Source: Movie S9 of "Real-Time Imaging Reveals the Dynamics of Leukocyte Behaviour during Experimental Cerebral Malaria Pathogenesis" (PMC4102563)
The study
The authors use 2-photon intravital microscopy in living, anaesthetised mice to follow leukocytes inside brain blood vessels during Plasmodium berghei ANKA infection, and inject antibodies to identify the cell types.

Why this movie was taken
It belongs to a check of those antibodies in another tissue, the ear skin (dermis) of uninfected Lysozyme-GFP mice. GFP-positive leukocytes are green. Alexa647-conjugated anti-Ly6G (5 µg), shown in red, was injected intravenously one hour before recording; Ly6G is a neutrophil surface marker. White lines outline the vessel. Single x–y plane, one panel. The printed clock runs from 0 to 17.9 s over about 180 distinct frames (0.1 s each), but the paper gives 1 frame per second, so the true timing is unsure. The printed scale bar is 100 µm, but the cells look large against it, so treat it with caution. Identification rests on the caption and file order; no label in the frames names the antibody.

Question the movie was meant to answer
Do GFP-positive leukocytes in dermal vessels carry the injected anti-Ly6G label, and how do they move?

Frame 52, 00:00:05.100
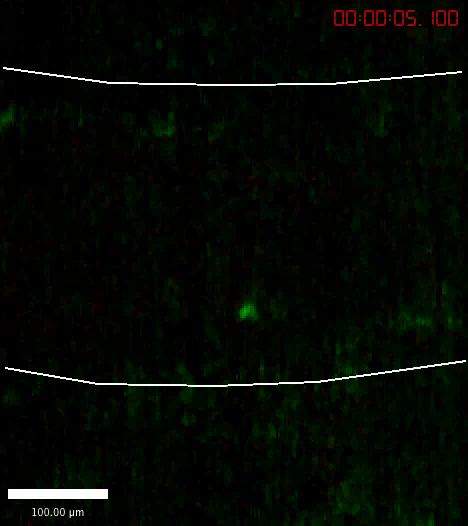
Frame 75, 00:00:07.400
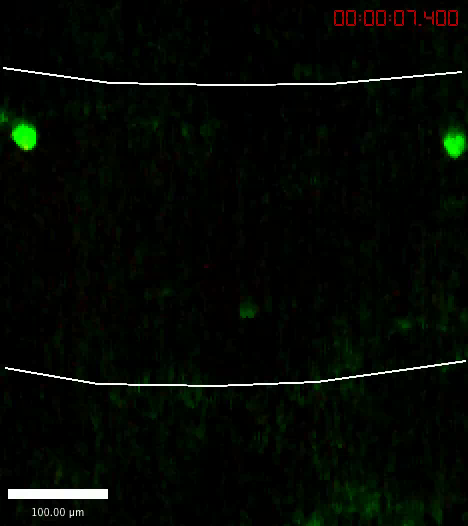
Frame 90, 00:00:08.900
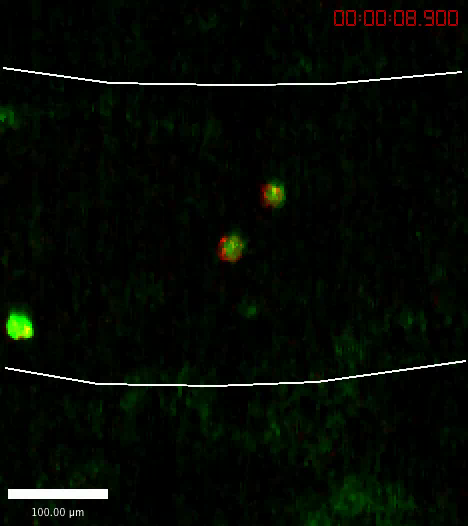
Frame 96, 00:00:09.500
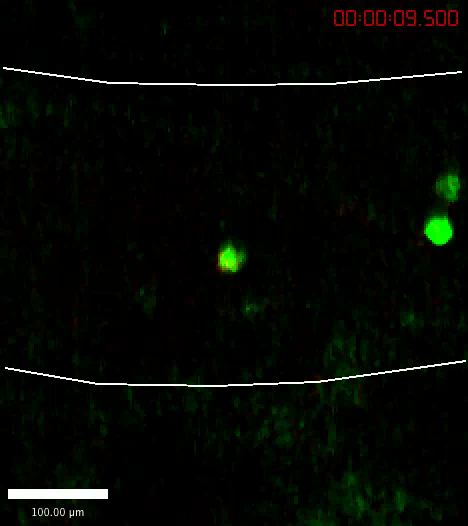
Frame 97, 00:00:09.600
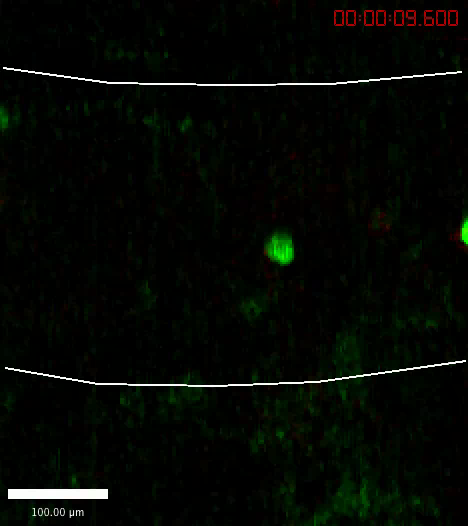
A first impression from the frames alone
The creeping GFP-positive cell follows a curved path: upstream and inward first, then back toward its nearer wall. The notes describe creeping upstream and then stopping. Measured against the neighbouring patch, the cell seems to do more. It starts about level with the patch across the vessel. By about 6.6-7.6 s it lies more than half a cell diameter nearer the lumen centre. It is level again near 13.2 s and about half a diameter nearer the wall by 15.3 s. Most axial separation is gained by about 8 s, so the later movement is mainly sideways. A shared sample shift cannot produce relative motion between neighbours, and blood flow cannot carry a cell upstream and then sideways. A turning path would suit active crawling by a patrolling monocyte, a crawling neutrophil or a perivascular cell. The values are by-eye readings of a dim trace, so confidence is moderate to low.

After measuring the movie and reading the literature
Slow skin-vessel cell moves upstream and turns
In one recording of a resting mouse skin vessel, one dim green cell creeps against the blood flow along a hook-shaped path, resembling the wall patrol already described for monocytes, although this cell's type and exact position were not proved.

What cannot be tested comes first: this movie has no vessel-wall label, no z-stack and no monocyte marker, and the event is one cell in one movie. The neutrophil-label test is weak.

Most white cells here sweep left to right, about 76 px per frame where they could be linked. One dim green cell does not. In 18 of 18 ten-frame averages a compact spot is present. Relative to the neighbouring patch it goes about 20 px toward the vessel middle, about 43 px upstream in all, then about 32 px back toward its nearer wall; a cell is about 24 px wide. The first reader's hook is confirmed, and starts earlier than stated. The second half of the file only replays the first.

Drift does not make the hook. Five of five fixed phantoms wandered 4 px or less, and the path shows even without correction. Focus is harder to dismiss. In frames 1-60 the patch stayed bright while the cell moved and dimmed, which argues for real movement. Yet cell and patch both dim as they move up the image, and tissue below the vessel barely shares their drift. A fixed curved object, or two objects swapping in focus, stays possible for the return.

The best reading is active crawling, probably on the inner vessel wall; the fading may be travel round the wall (untested). Cell type is open. Its red signal is near background, but 11 of 32 similarly bright passing-cell links are as poor in red. Slow objects outside the outline in movie S7 keep a tissue-side cell in play.

With the paper's 1 frame per second and the Fig 3F bar (about 0.29 um per px), the path is about 22 um at about 8 um/min; the printed bar gives 27, and the printed clock would give 77 or more. Patrolling monocytes in resting dermal venules are reviewed at 17 um/min with confinement 0.63, against 0.58 here, and with hairpins and upstream travel.

The paper does not report it: Fig 3F and the captions show rolling cells and Ly6G staining, and Figs S5 and S6 concern infected brain. No clear upstream hook appeared in 2 of 2 other dermal movies; S8 has a slow downstream cell.

So one cell's hooked upstream path is real in the pixels; crawling is likely, patrol by a monocyte plausible, and the behaviour itself already known.

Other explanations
1. Perivascular or interstitial cell above or below the vessel, about 0.25. For: no wall marker; injected antibody may not reach it; 2 tracked S7 objects move slowly outside the outline. Against: compact round body, weak evidence only.
2. Crawling neutrophil, about 0.15. For: Lysozyme-GFP marks neutrophils, their crawling can be upstream or sideways, and low red does not exclude them (11 of 32). Against: near-background red in 1 of 1 cell; review says neutrophil crawling is evident only on activated endothelium.
3. Fixed curved object swept by focal drift, about 0.12. For: steady vessel-level drift, late patch fading, brightness tied to image y for cell and patch. Against: patch steady in frames 1-60; cell-sized spot throughout.
4. Two objects, one leaving and one entering focus, about 0.1 (overlaps 3). For: dim middle, signal to noise 3-9. Against: spot in 18 of 18 windows with gradual steps.
5. Tracking noise or shared in-plane drift: rejected by 5 of 5 phantoms.

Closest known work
PMC5742122 (opened): nearest. Patrolling monocytes in resting dermal venules move at 17 um/min, confinement 0.63, with or against flow, with hairpins, loops and waves. Same: tissue, resting state, upstream travel, turn, similar ratio. Differs: cell identity is established there; here 1 Lysozyme-GFP cell, identity and compartment unproved. Left as new: only this unremarked example.
PMC8485030 (opened): flow-independent looped patrol in microvessels; same behaviour, same identity gap.
Auffray 2007 (cited by these) not opened. PMC5013671, PMC5821889, PMC4072804: search results only, not opened.

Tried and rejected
Shared drift: removed with the patch, and also checked in raw coordinates; hook remains. Uniform rigid drift is itself too simple, because tissue below the vessel hardly moved. Static phantoms: 5 of 5 stayed within 4 px. Repeat in the second half: same frames replayed. Focus sweep: not excluded, and the brightness-position link in cell and patch (0.89, 0.90) speaks for some focus effect. Ly6G negativity as identity: rejected (11 of 32 links equally red-poor; most links last one frame, so they are not a clean count of cells). A check failed on its last window (no usable frames); that window was measured by medians in checks. S7 trackers c and d locked on the outline and were discarded; the S7 reference cell itself drifted 6 px and was lost at the end. The by-eye S7 upstream arc was therefore dropped.

